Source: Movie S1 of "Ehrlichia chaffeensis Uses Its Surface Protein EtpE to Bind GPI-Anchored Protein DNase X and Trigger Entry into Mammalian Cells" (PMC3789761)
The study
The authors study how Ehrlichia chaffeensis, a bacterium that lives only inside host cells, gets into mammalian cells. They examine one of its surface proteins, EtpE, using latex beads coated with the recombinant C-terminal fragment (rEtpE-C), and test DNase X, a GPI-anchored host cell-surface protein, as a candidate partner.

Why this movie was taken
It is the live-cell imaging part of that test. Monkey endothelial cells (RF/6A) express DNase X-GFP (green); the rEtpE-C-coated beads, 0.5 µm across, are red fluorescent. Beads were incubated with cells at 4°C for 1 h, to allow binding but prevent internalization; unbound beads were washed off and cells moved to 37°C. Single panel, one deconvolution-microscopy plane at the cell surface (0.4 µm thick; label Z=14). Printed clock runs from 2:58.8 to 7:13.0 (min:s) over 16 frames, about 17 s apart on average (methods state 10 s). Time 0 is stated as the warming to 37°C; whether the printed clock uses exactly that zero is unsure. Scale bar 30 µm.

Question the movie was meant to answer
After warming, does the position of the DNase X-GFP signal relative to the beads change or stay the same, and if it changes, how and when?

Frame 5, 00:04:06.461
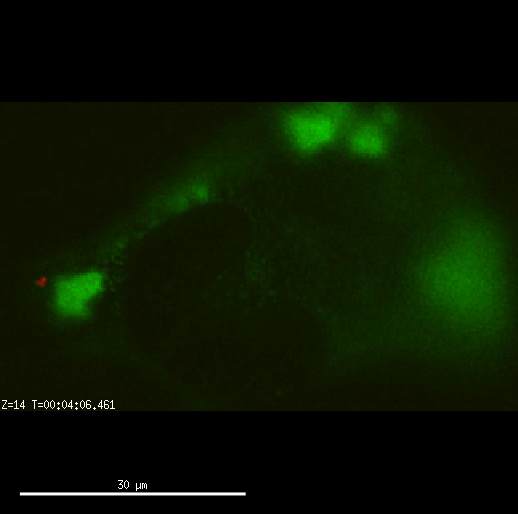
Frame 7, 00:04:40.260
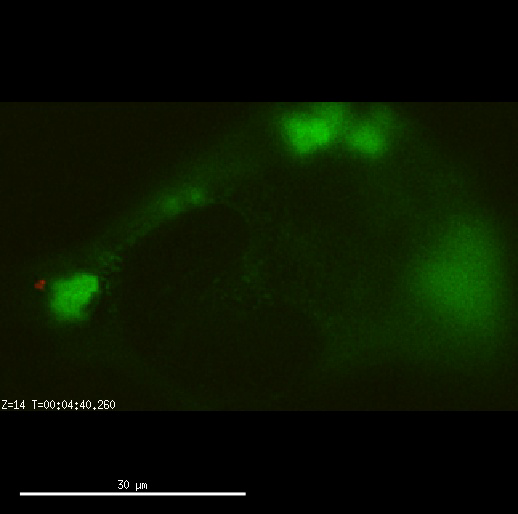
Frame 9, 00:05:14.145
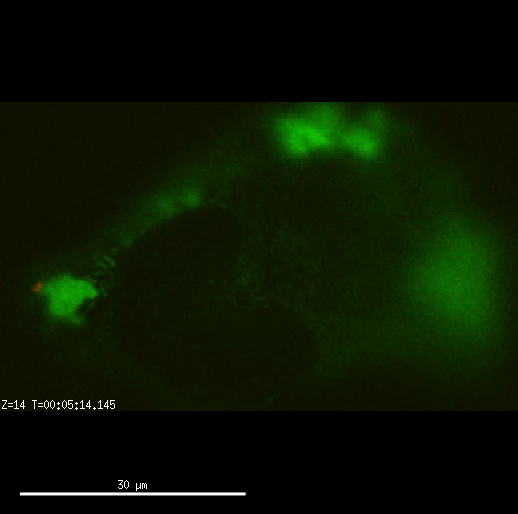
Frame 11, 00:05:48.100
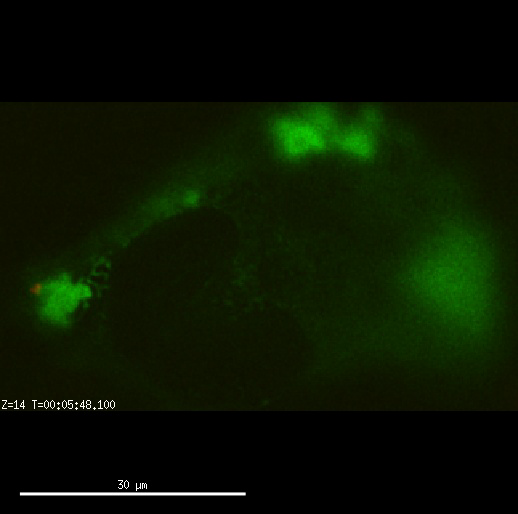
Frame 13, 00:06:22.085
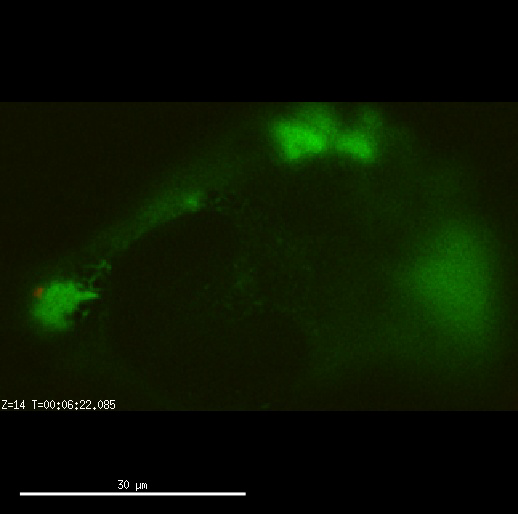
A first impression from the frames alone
A local shoulder of DNase X-rich membrane closes the last gap at bead level, with a short-lived local excess of DNase X-GFP. Frames: at 4:57-5:14 the patch front extends at bead level and abuts the clump. The notes' measurements give about 0.5 µm of local extension beyond whole-cell shift, and a bead-site signal modestly above that at the same distance elsewhere along the front until 5:48, no longer clear from 6:05. Inference: once the bead is about a bead diameter away, mobile DNase X or a small protrusion may be captured by rEtpE-C, which would make engagement a short-range step after longer transport. The patch also remodels at its rear and flank, so a chance protrusion and blur remain possible.

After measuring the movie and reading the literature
A small receptor bulge meets the bead
In the one encounter filmed, a small bulge of a receptor-rich patch crosses the last micrometre to a bead carrying an Ehrlichia entry protein, but the same patch also bulges where there is no bead and no uncoated-bead movie exists, so whether the bead caused it is untested.

This rests on one bead clump, one patch and one cell. The tests that would settle cause (uncoated beads or another GPI-anchored protein live, many encounters, the other focal planes) cannot be run from the supplied files.

What is seen: the DNase X-rich patch does not meet the bead as a flat front. Between 4:40 and 5:31 (frames 7-10), after allowing for whole-cell movement, its edge at bead level advances about 1.2 µm while the edge 2 µm lower advances 0.1 µm. A shoulder of 0.3-0.4 µm above the smoothed outline lasts frames 8-12. In frames 9-11 green at the bead is 18-43% above points at equal distance from the bright contour, centred on the bead. Bleed-through is negligible. The observation stands, with an end time that depends on method.

What is untested is capture by rEtpE-C. The same patch bulges without a bead: in frames 8-10 its rear flank protrudes as much or more and carries a larger excess, a rear process later reaches about 5 px, and from frame 13 the lower bead-free front overtakes the bead row by 0.7-1.4 µm. A corner near bead level exists with the bead still 1.5-1.9 µm away. No separate green spot forms at the bead, and green there does not keep rising.

Several results go the other way. In frame 11 the bead-side excess exceeds the rear one. At threshold 80 only the bead side persists through frames 8-11. On the bead-facing front about 2% of windows pass, and the bead's own windows may supply most of these. The edge of the upper patches, where measurable, is fairly flat. I therefore hold undirected remodelling at only 50%, capture at 30%, focus or tilt at 15%, blur at 5%.

Two cautions: much of the approach is bead and cell nearing each other, and the bead steadily leaves focus while the patch's rear edge sharpens, so overlap in one plane need not be contact in depth.

The paper reports approach and overlap and plots one line at three times. The shoulder is visible in Fig. 5E at 5:13 and 5:47 but not described. Fixed controls support specificity of final clustering, not the approach. Capture of a nearby membrane fluctuation is the existing ratchet account of the phagocytic zipper (PMC2991294). What is left as new is a single described encounter. The z stacks were acquired and could decide it.

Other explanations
1. Short-range capture: DNase X or a small protrusion held by rEtpE-C once within about a micrometre. About 30%. For: timing, centring, rarity on the front; far-Western, pull-down and co-immunoprecipitation show binding; filopodia-like membrane embraces beads at 2-8 h. Against: a corner precedes close range; no separate green spot at the bead; excess not retained; equal or larger bead-free rear lobes in f8-f10.

2. Focus or tilt change in a thick patch, so that the single plane cuts a different outline. About 15%. For: red core fraction (Rsum5/Rsum9) falls from 0.94 to 0.67, so the bead leaves focus; rear-edge gradient rises from about 9 to 13 and the front falls to 5-6 by f15-f16. Against: the front gradient holds at 7-8 in f7-f9 while the shoulder forms, and the shoulder is local.

3. Blur or bleed-through alone. About 5%. Bleed-through is negligible; equal-distance comparison leaves the f9-f11 excess. No three-dimensional blur correction was possible.

4. Whole-cell drift alone. Excluded as the full account: bead and cell near each other by about 2.7 µm over the movie, a large part of the approach, but this cannot give the 1.1 µm difference between rows.

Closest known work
Nearest in mechanism: PMC2991294 (opened at passages), ratchet model of the phagocytic zipper. A membrane fluctuation near a particle is captured by ligand-receptor binding and stabilised; one far away may retract. Same: the logic of the proposed short-range step. Differs: Fc receptor, modelling and COS-7 cells, no DNase X.

Nearest in system: PMC3789761 (source, opened): same movie; reports approach and merging, not a late local shoulder.

Left as new: only the description of a late shoulder with a brief bead-level excess in one encounter.

PMC13649258 (opened at passages): membrane DNaseX recruited early to macrophage phagocytic cups; its abstract links F-actin to physical engagement. Differs: macrophages, DNA-sensor beads, no EtpE.

PMC8834651 (opened at passages): review of EtpE-DNase X-CD147-N-WASP, lateral redistribution and filopodia; no approach kinetics.

PMC7175088 (opened at passages) and PMC5698551 (opened; searched words not found): signalling and ROS work; no such live imaging in what was read.

PMC6032007 (not opened; title and abstract only): filopodia and target capture by fish immune receptors.

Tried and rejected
Threshold 130 contour: bead-side shoulder not persistent (minimum -0.7 px). Threshold 140 excess test: rank high only in f9-f10, because distances become long and the reference mixes in patch signal. Upper bead-free patches as a control: the two patches merge at threshold, so high sector ratios there (up to 1.9) mark a neighbouring patch; the lower boundary elsewhere is fairly flat, roughly 0.85-1.15. That flatness gives no support to lobes forming on every patch, so the lobing claim is kept to the one patch measured. First call used a wrong crop; first registration script failed on library version, replaced in checks. The shoulder test does detect an obvious case, the rear lobe of 4-5 px in f12-f16. Not run: a front-only chance rate with the bead's own windows removed. Eight literature searches found no paper with this exact result.

